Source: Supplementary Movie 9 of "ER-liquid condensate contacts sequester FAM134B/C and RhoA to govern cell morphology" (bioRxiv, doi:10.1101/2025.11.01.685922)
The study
The authors use mouse pancreatic ductal adenocarcinoma (PDAC, KPC) cells to study the ER-phagy receptors FAM134B and FAM134C, the cAMP-binding protein PRKAR1A, and cell behaviour when cAMP is raised with forskolin.

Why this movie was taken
It is the vehicle control of a 3D spheroid invasion assay, for comparison with forskolin-treated wild-type and knockout spheroids. Wild-type PDAC cells (4,000 per well) formed a spheroid over 3 days, then were embedded in collagen type I. DMSO was added for the final 20 h of the movie, according to its legend. Single panel, Incucyte brightfield, 4x lens, no fluorescent marker; grey levels only show how much light passes. One image every 4 h over 40 h; the clock at bottom right reads days, hours and minutes. Scale bar 1 mm; field 4.34 x 3.25 mm. The paper does not identify the other dark objects and filaments in the field.

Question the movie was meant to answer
How do the spheroid and its cells behave in the collagen over time without forskolin, and do any cells move as a group or singly?

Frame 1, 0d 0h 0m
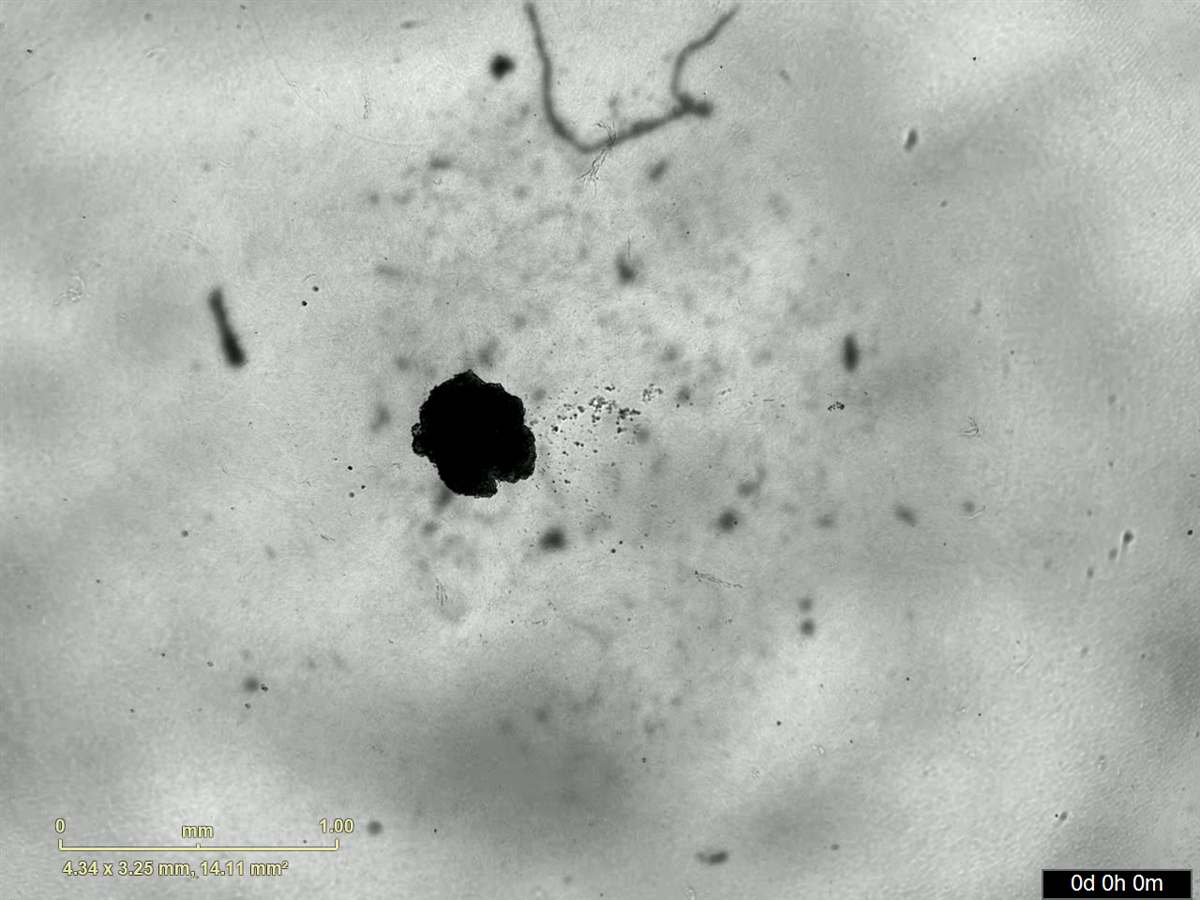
The PDAC cells have packed into one cohesive spheroid about 0.45 mm across, so dense with cells that almost no light gets through. Its edge is lobed and knobbly, with a notch on one side, which suggests that smaller clumps merged during the three days of assembly without fully rounding up. Cell-cell adhesion and cortical tension normally hold such an aggregate together. Collagen I gives the outer cells a fibrous matrix to grip through integrins, and in other carcinoma models cells then invade by pulling on fibres and cutting them with proteases, either as cohesive strands or as single cells.

The experiment asks which of these behaviours wild-type cells show without forskolin to raise cAMP. By the legend, DMSO comes only in the last 20 h, so this is the untreated starting state.

Invasion has not visibly begun: the boundary is sharp, with no strands or spindle-shaped cells reaching into the gel. Small rounded particles trail away from one flank. They are probably loose cells or dead-cell debris shed when the spheroid was transferred, rather than migrants, though a single frame cannot settle that. The spheroid's opacity hides whether its core is alive; at this size, poor oxygen supply there is plausible.

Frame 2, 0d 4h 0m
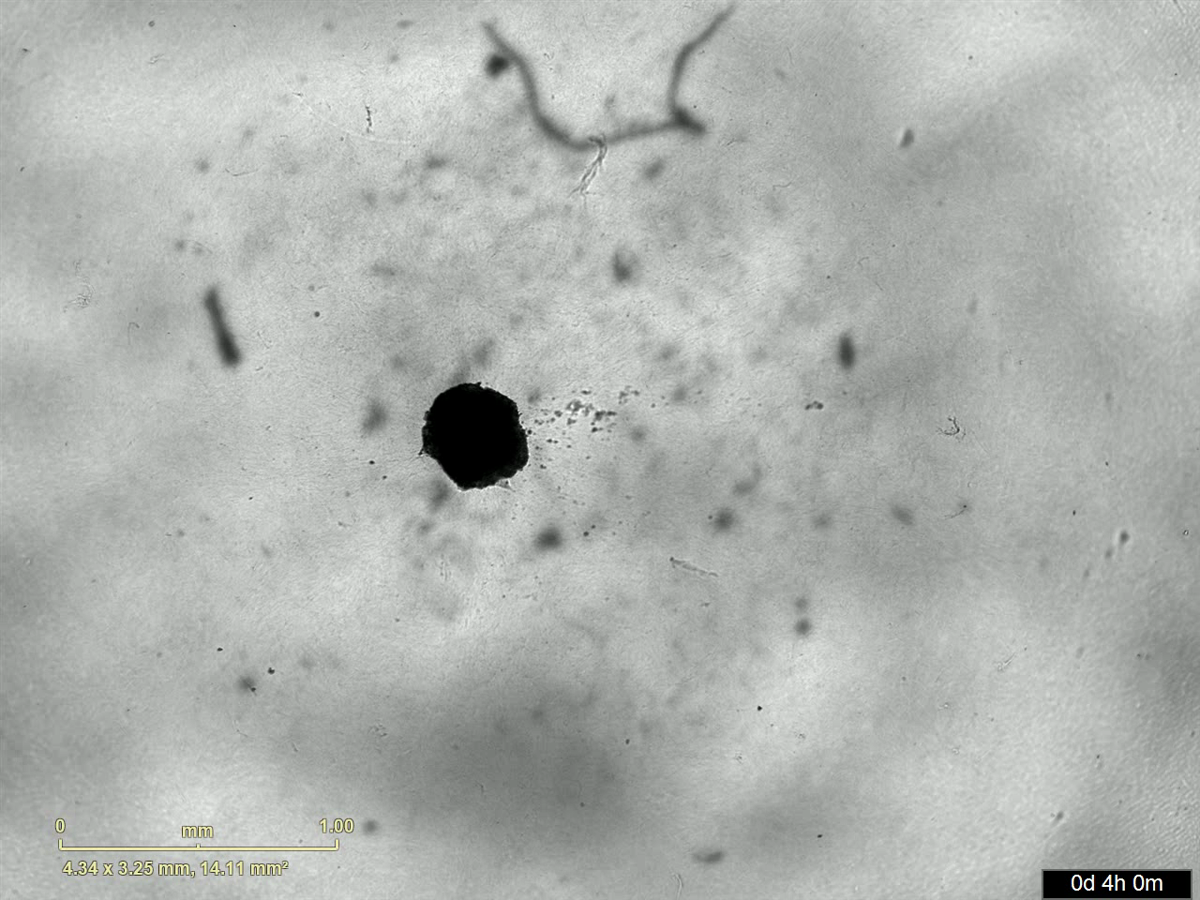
The PDAC cells have contracted the spheroid and are pulling on the collagen around it. The lobes have merged, the notch has closed, and the diameter has fallen from about 0.45 to 0.38 mm. This smoothing fits cells strengthening their contacts while actomyosin tension rounds the aggregate, although cell loss or death could contribute to the shrinkage.

Outer cells now seem to grip the matrix: a few short, pointed protrusions leave the edge, and faint lines radiate into the gel, probably aligned collagen fibres. In-focus particles on several sides have moved inward, some by nearly 0.1 mm and from about 1 mm away, while most blurred objects barely shift. That suggests the gel is carrying them, probably through integrin-linked traction, though gel settling could add to it. The flank particles are therefore passive markers here, not migrants.

No strand or single cell has clearly left the spheroid; traction precedes any visible invasion.

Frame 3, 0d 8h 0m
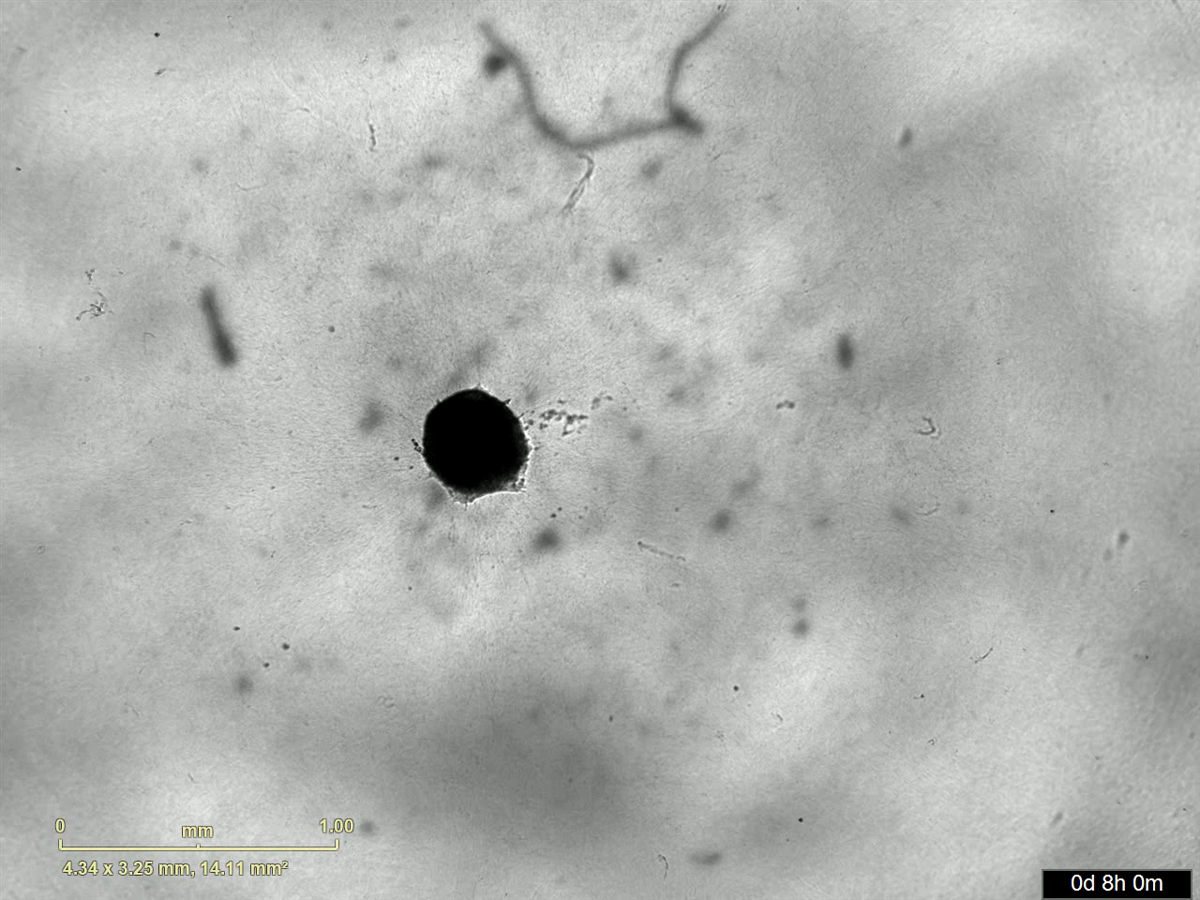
The PDAC cells keep hauling the collagen inward and have begun to spread out from the spheroid while staying joined. The dense body is smoother and rounder but still about 0.38 mm across, so its rapid compaction has largely ended. Short spikes now stud much of the margin. On the lower side a thin, translucent rim reaches roughly 40-50 µm out, with its edge bowed inward between pointed corners. That shape suggests outer cells anchored to the gel at the corners, with tension, probably actomyosin, pulling the edge between them taut. Bunched collagen could contribute to the rim.

Sharp particles and fibres have again moved about 0.1 mm toward the spheroid, some from more than 1.5 mm away, and the flank debris has drawn closer together. Continued movement from several sides favours cell traction over gel settling.

No cell has clearly detached; the dots beside the spheroid could be debris gathered by the gel. This early outgrowth looks collective, and precedes DMSO.

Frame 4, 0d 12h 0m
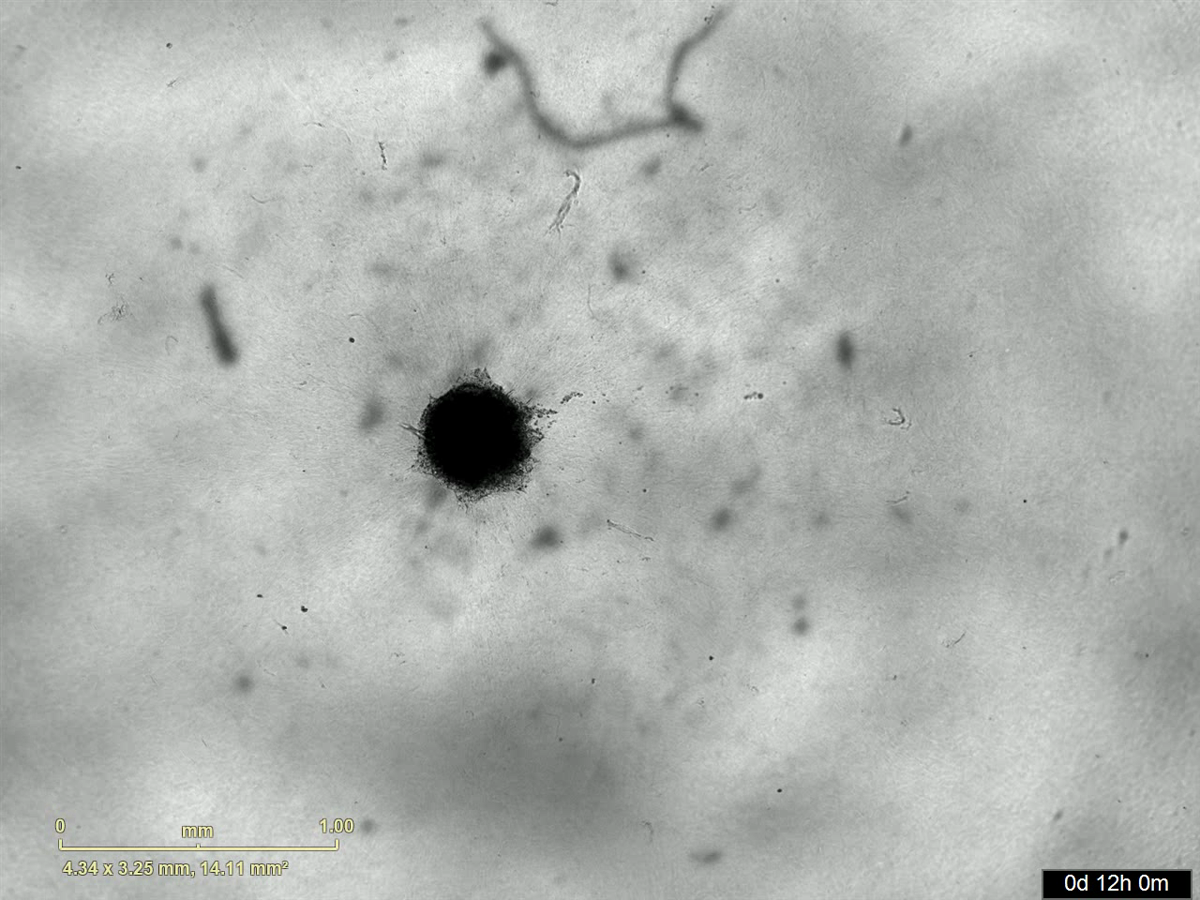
The PDAC cells have begun invading the collagen from nearly the whole margin. The taut rim that bowed between anchor points at 8 h has given way to a ragged, granular fringe, mostly 30-60 µm deep and bristling with radial spikes. The longest, a paired process opposite the debris flank, reaches about 90 µm, although a fibre drawn against the spheroid could look similar. The dense body stays near 0.38 mm, so outer cells are probably crawling out along aligned fibres, with integrin grip and perhaps proteolysis; growth may contribute.

Traction continues alongside outgrowth: embedded fragments again move inward by about 0.07-0.11 mm, some from more than 1.5 mm away. Fine radial lines around the spheroid suggest aligned collagen that could guide the cells.

The fringe remains joined to the body, so this still looks like collective outgrowth with pointed leaders. The loose dots on the debris flank were carried in with the gel and now meet the fringe, so they are not evidence of single-cell escape. DMSO should not yet be present.

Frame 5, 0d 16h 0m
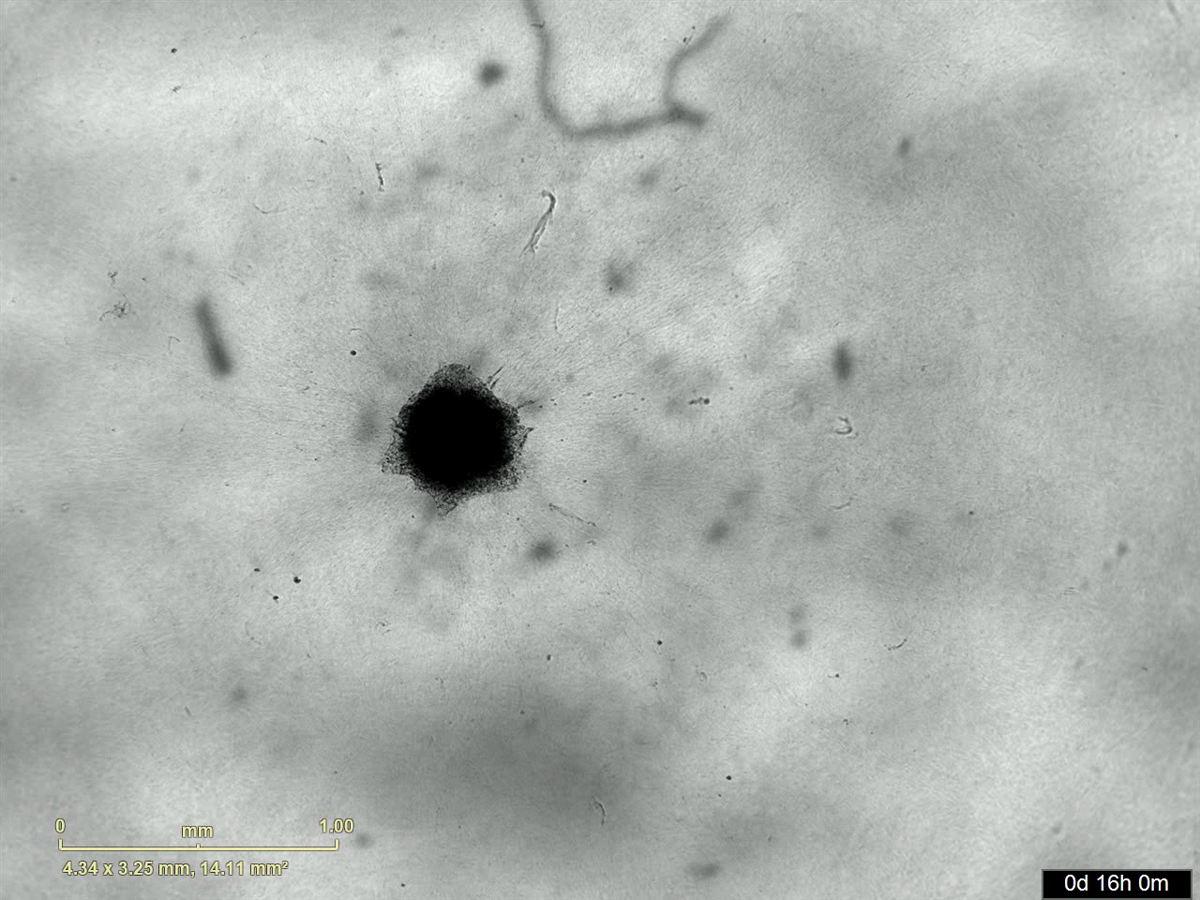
The PDAC cells are now advancing as broad, joined fronts. The spiky fringe has filled out into lobes and wedges reaching about 80-90 µm at several places, widening the whole structure from roughly 0.47 to 0.54 mm while the dense body stays near 0.38 mm. The cobbled, translucent texture suggests many outer cells moving together; cell-cell adhesion probably keeps followers behind the pointed leaders. Division may add cells, but cannot be seen here.

Traction remains strong. Sharp fragments have moved about 0.08-0.14 mm closer to the spheroid from several sides, and the radial lines are clearer, consistent with collagen aligning under tension. The spheroid itself has shifted about 0.06 mm relative to blurred objects, perhaps from uneven pulling across the gel.

The long paired process seen earlier is no longer distinct; another lies elsewhere on the margin. Either could be leader cells or drawn-in fibres. Much of the flank debris has reached the margin, and no single cell has clearly escaped. DMSO is not yet due.

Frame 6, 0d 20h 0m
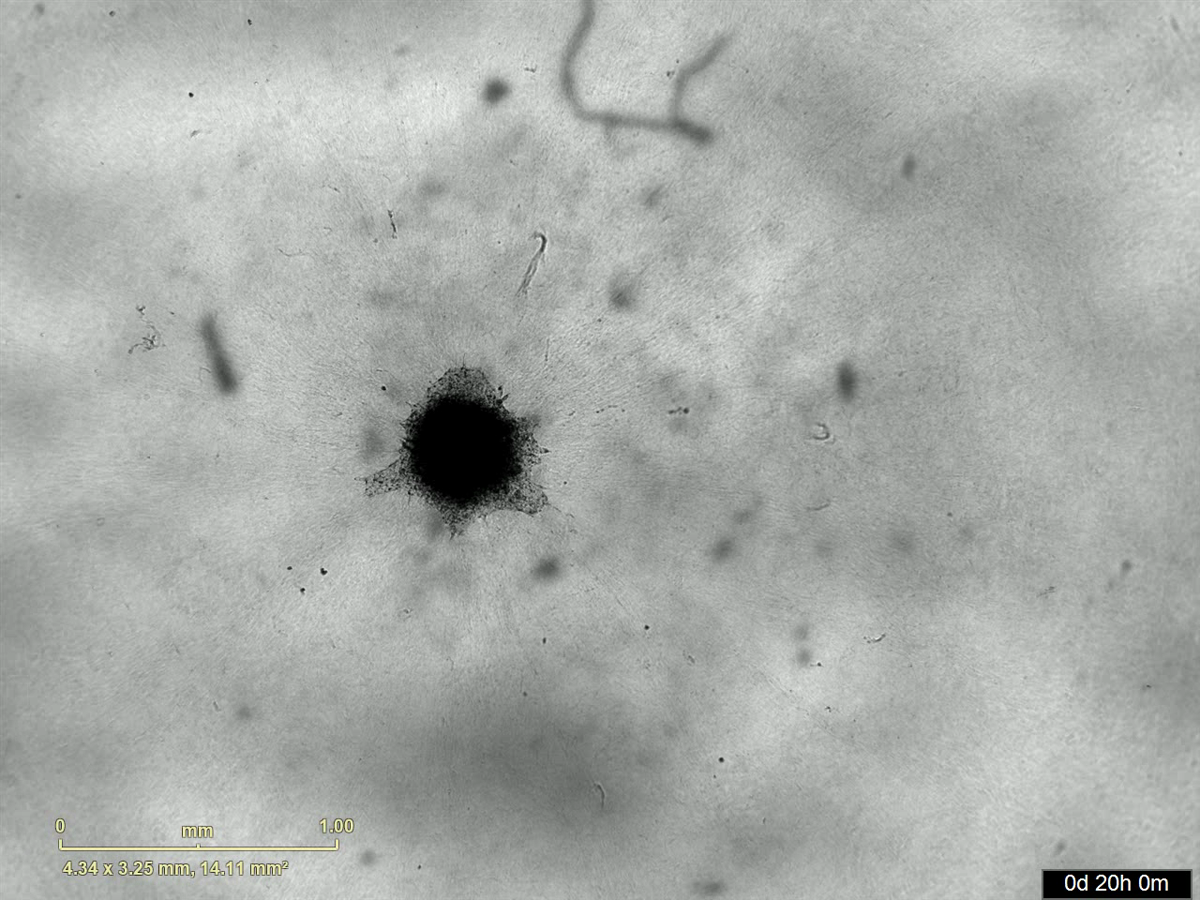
The PDAC cells have turned parts of their broad front into a few multicellular strands. The longest has grown from about 0.09 to 0.2 mm at one lower corner. Another lobe reaches about 0.15 mm and now meets a fine, straight fragment that was separate at 16 h. The contracting gel has carried this fragment inward since the start, so cells and fragment approached each other, and guidance of the tip is only a guess. Other margins advanced much less, so invasion is now uneven, probably because leaders on well-aligned, tensed collagen pull joined followers along. Inward-bowed edges between lobes fit tension across those connected cells.

Traction persists: sharp fragments have moved 0.09-0.13 mm closer, some from 1.7 mm away, so the strands are advancing against inward-moving gel. The dense body stays near 0.38 mm.

The paired process beside the dome has been reduced to a stub at the margin, which favours a drawn-in fibre or debris, though cell retraction is possible. The dots nearby moved in with the gel, and no single cell has clearly escaped. By the legend DMSO is due only now, so if that timing holds, this collective pattern arose without it.

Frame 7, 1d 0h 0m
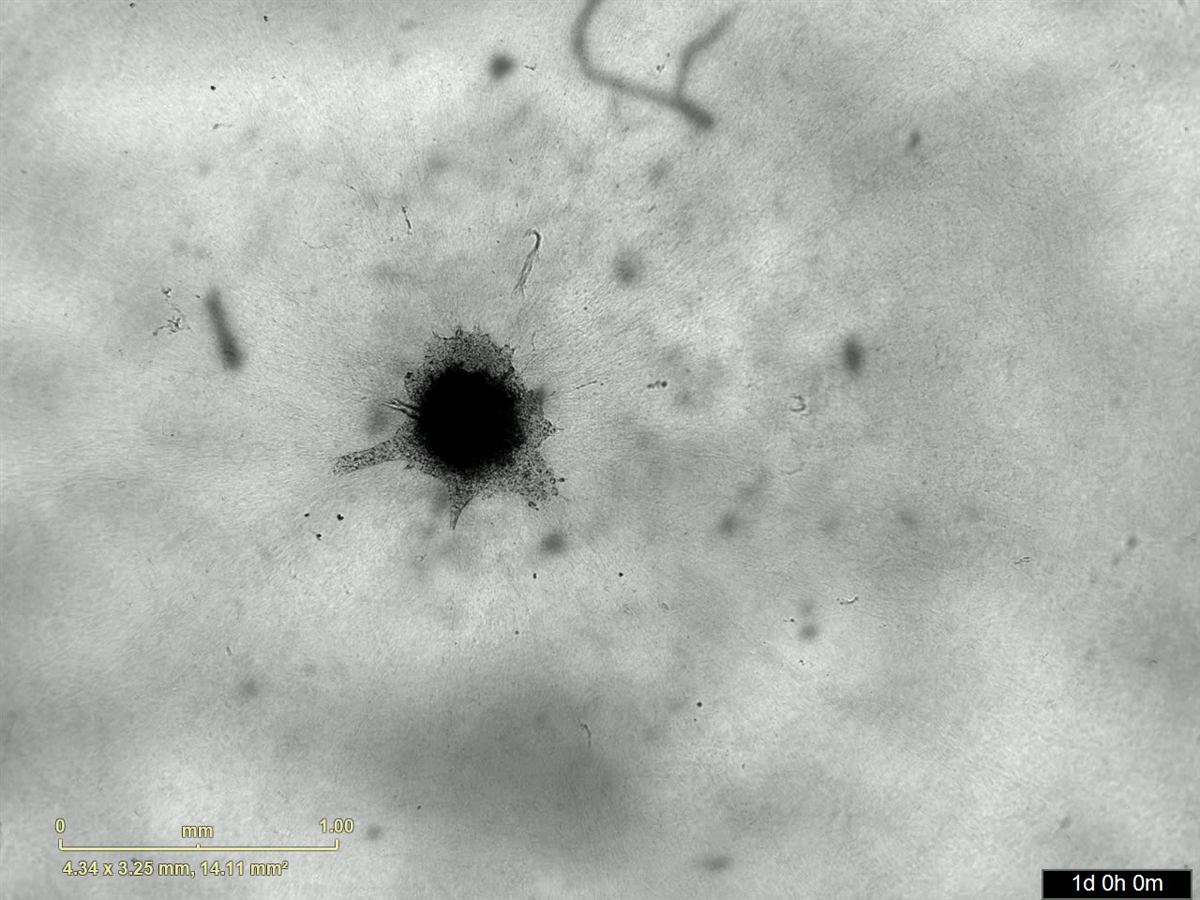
The PDAC cells are extending the longest strand by collective invasion. It now reaches about 0.32 mm from the dense body, up from 0.2 mm, and advanced roughly 30 µm/h as a straight, granular cord. Its breadth of about 60-70 µm suggests several cells abreast, probably following leaders along tensed collagen.

A second strand has sharpened into a taut spike about 0.2 mm long. The opposite dome has become a wider, toothed front, as if several leaders now compete there. The corner lobe that met a fine fragment has mostly broadened, so that contact did not visibly speed it up. Rounded dots at its edge could be loosening cells or drawn-in debris.

Sharp fragments moved another 0.09-0.12 mm inward, so the cells still contract the gel. Above the long strand, the smooth paired process last distinct at 12 h stands out again, from a stub to about 0.12 mm. Unlike the granular cords it shows no cell texture, so it may be a fibre or debris held in the spheroid, and a focus change could have helped to reveal it.

No cell is clearly free. With DMSO nominally present for 4 h, invasion continues, as expected of a vehicle.

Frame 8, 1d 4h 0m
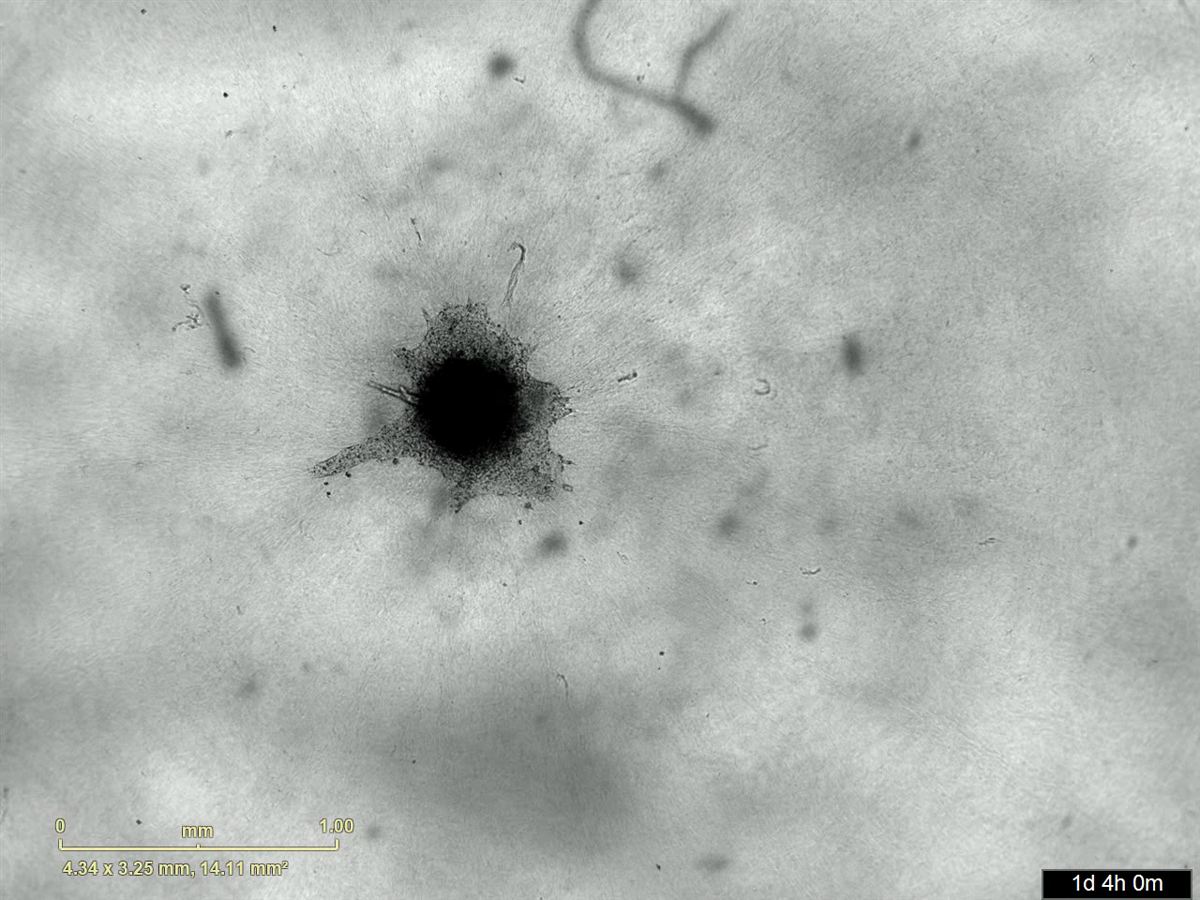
The PDAC cells are still invading together, now by filling in behind their leaders as well as lengthening the strands. The longest strand has grown from about 0.3 to 0.4 mm beyond the dense body, roughly 20-25 µm/h, and its base has widened into a wedge, probably as followers feed in. The lower spike has blunted without lengthening, while the gap between it and the corner lobe has filled by nearly 0.1 mm. Leadership therefore seems local and temporary.

Collagen contraction is uneven. Sharp fragments on the lower right moved about 0.15-0.23 mm, those on the upper left about 0.06 mm, and the spheroid shifted 0.05 mm upward, perhaps toward stiffer or better-anchored gel.

A hooked fragment with a forked tail, embedded above the dome since the start, moved in with the gel and now nearly touches the front, as inert debris would. The smooth paired process above the long strand instead lengthened outward by about 70 µm, which fits cells pushing out, an inert fibre emerging from the spheroid, or refocusing. Dots beside the long strand's tip were carried in from the gel; no cell has clearly escaped, 8 h after nominal DMSO.

